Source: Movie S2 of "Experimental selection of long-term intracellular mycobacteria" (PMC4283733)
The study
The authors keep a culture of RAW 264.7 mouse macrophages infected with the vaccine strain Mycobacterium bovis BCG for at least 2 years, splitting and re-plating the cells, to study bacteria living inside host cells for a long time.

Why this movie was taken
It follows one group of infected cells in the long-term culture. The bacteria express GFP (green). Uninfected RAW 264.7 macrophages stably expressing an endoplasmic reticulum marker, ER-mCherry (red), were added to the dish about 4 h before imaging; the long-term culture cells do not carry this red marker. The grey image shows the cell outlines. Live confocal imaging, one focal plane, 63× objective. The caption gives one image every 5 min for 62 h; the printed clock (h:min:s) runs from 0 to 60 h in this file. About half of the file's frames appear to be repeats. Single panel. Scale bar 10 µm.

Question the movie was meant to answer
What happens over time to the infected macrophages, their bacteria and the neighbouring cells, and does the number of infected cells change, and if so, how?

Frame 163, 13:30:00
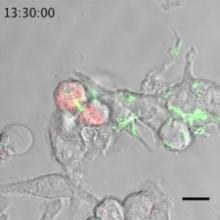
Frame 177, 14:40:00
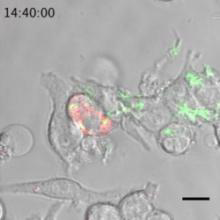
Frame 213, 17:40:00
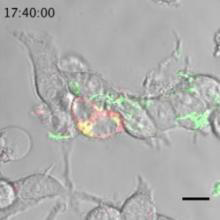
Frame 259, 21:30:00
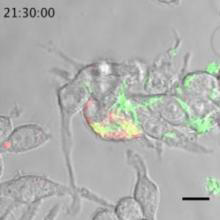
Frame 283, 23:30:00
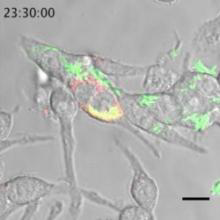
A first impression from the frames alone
Mitosis of a newly infected macrophage reverses into a binucleate host while a BCG clump bridges the furrow. Seen: the ER-marked cell rounds by 12:40, furrows by 13:10, and a rod-shaped GFP mass spans the cleft at 13:30 to 14:00. The two bodies share one outline at 14:40, and two nuclear clearings stay in one ER territory for hours. Known from earlier notes: a Salmonella microcolony in the furrow makes epithelial cells binucleate (PMC4936369). Inference: stiff, clumped mycobacteria may block abscission, so infection turns two potential hosts into one large one. A single case cannot exclude spontaneous failure or light damage.

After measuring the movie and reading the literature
Bacteria in the cleft, macrophage division fails
In one filmed case, a newly infected macrophage starts to split in two while a rod-like mass of BCG lies in its cleft, but the halves merge again into one two-nucleus cell that dies about 15 hours later; whether the bacteria caused the failure is untested.

This rests on one cell, and the tests that would show cause cannot be run here: there is no inert cargo, membrane or midbody marker, second plane or uninfected ER-mCherry division.

A macrophage carrying BCG should pass its bacteria to daughters when it divides; the source paper shows this in Movie S3. In Movie S2 one newly infected host fails to divide.

The ER-mCherry cell begins clean and holds scattered bacteria by about 10:30. It rounds by 12:40-13:00 with the bacteria in a straight bundle and furrows at 13:10. In seven of seven frames from 13:10 to 14:10 green peaks at or close to the neck. The neck narrows from 7.3 to about 3.5 µm at 13:50, then reopens to about 10 µm by 14:30; the bodies return from 13-15 to 8 µm apart, and the middle is then free of bacteria. Nuclei have already re-formed, so this is late furrow regression. No thin bridge was seen, so 'abscission block' overstates it.

One cell with two nuclei results. I checked the boundary against a positive control: the brightfield dip is 33-46 between truly touching sisters, 29-37 in this cell's cleft at 13:50-14:10, and 1-12 in 12 of 13 later frames; one frame (16:00) goes against, at 24. ER between the nuclei is one peak from 15:00 to 22:30; later red is too weak, and a thin line appears at 26:30-27:10. The cell dies at 29:50-30:10.

Did the clump cause it? Three of three infected Movie S3 divisions with bacteria off the furrow complete, as does one division without visible bacteria in this field. One failure against four completions is weak (p = 0.2), and only the failing cell carries the transgene. The bundle, about 7-8 µm by eye, is nearer the nanotubes that pass (5 µm) than those that block (20 µm). Spontaneous failure, label or light, and a general infection effect remain open. I put binucleation at 0.92 and causation at 0.5.

The paper does not report it. Fig. 2D follows this very cell but jumps from 12:10 to 21:05, labelled 'cell2-bact growth', and text and supplement credit the movie with growth, death and efferocytosis. So the growth and death shown there happened in a cell with two nuclei.

The mechanism is known: Salmonella microcolonies collapse the furrow in the same position-dependent way. BCG giant cells have been linked to mitotic defects, M. bovis ones to fusion. Left as new is one filmed example with mycobacteria in a macrophage furrow, a reason to count divisions by bacterial position.

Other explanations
Rivals 1-3 share the remaining 0.5 on cause; 4-5 question the observation or position.

1. Spontaneous failure, or failure from light dose or the ER-mCherry transgene (0.3). For: Movie S3 has a cell already showing at least three clearings at the start, so multinucleate cells exist in this culture by unseen routes. Against: 4 of 4 other scored divisions complete under imaging, but none carries ER-mCherry.

2. Infection-driven mitotic defect independent of position, such as the DNA-damage route (0.15). For: mycobacteria and their ligands do this in progenitors. Against: failure comes within hours of uptake, the published route takes days; 3 of 3 infected Movie S3 cells complete.

3. Completed division then re-fusion of sisters (0.05). Against: the ER neck is never lost in 7 of 7 frames, and the merge takes 10-20 min.

4. Two sisters pressed together with a membrane between (0.08). For: brightfield dip of 24 at 16:00, thin ER line at 26:30-27:10, late red too weak. Against: dip 1-12 in 12 of 13 frames versus 33-46 for real touching sisters, single ER peak for 7.5 h, one common death.

5. Clump above or below the furrow (0.15). For: one plane, overlapping infected neighbours. Against: the rod is in focus with the ER, turns with the axis and leaves the middle as the neck reopens.

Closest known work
Nearest: PMC4936369 (opened by passages). Salmonella microcolonies in the furrow of epithelial cells: the furrow forms and collapses to a binucleate cell, while microcolonies elsewhere allow division. It also cites latex beads, Chlamydia inclusions, phagocytosed dead cells and fibres. Same: position, furrow collapse, binucleation, off-furrow contrast. Differs: bacterium, host cell, and many cells with controls. Left as new: one mycobacterial example in a macrophage, without proof of cause.

PMC4910772 (opened by passages): nanotubes of about 20 µm bridge daughters and make binucleate cells; about 5 µm ones do not. Differs: inert fibres, cancer line; the length rule partly speaks against a 7-8 µm bundle.

PMC8016882 (opened by passages): mycobacterial giant cells from DNA damage and mitotic defects, with BCG; binucleate cells discussed as an early stage. Differs: diffuse signalling, not cargo in the furrow.

PMC7993774 (opened by passages): M. bovis multinucleate bovine macrophages, discussed as fusion.

PMC4891019, PMC5355243 (abstracts only): asbestos and cytokinesis regression or failure.

Nine searches of open papers returned none showing mycobacteria in a macrophage furrow; papers outside this collection were not searched.

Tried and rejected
Whole-cell red mask for area over time: too noisy because coarse colour leaks into neighbours; used only for shape at the furrow.

Yellow mass position along the nucleus-to-nucleus axis as proof of one cytoplasm: median 0.44-0.63 at 16:00-20:20, then 0.80-1.30, but it was already 1.14 at 15:00, and neighbouring bacteria overlap, so it proves nothing.

ER continuity after 23:20: inconclusive, signal near zero at 23:20.

Movie S3 multinucleate cell as a second failure: its origin precedes the film, and its filmed division completes.

More divisions for the count: none scorable in the Movie S3 upper left or the right of the main cluster to 15:40.

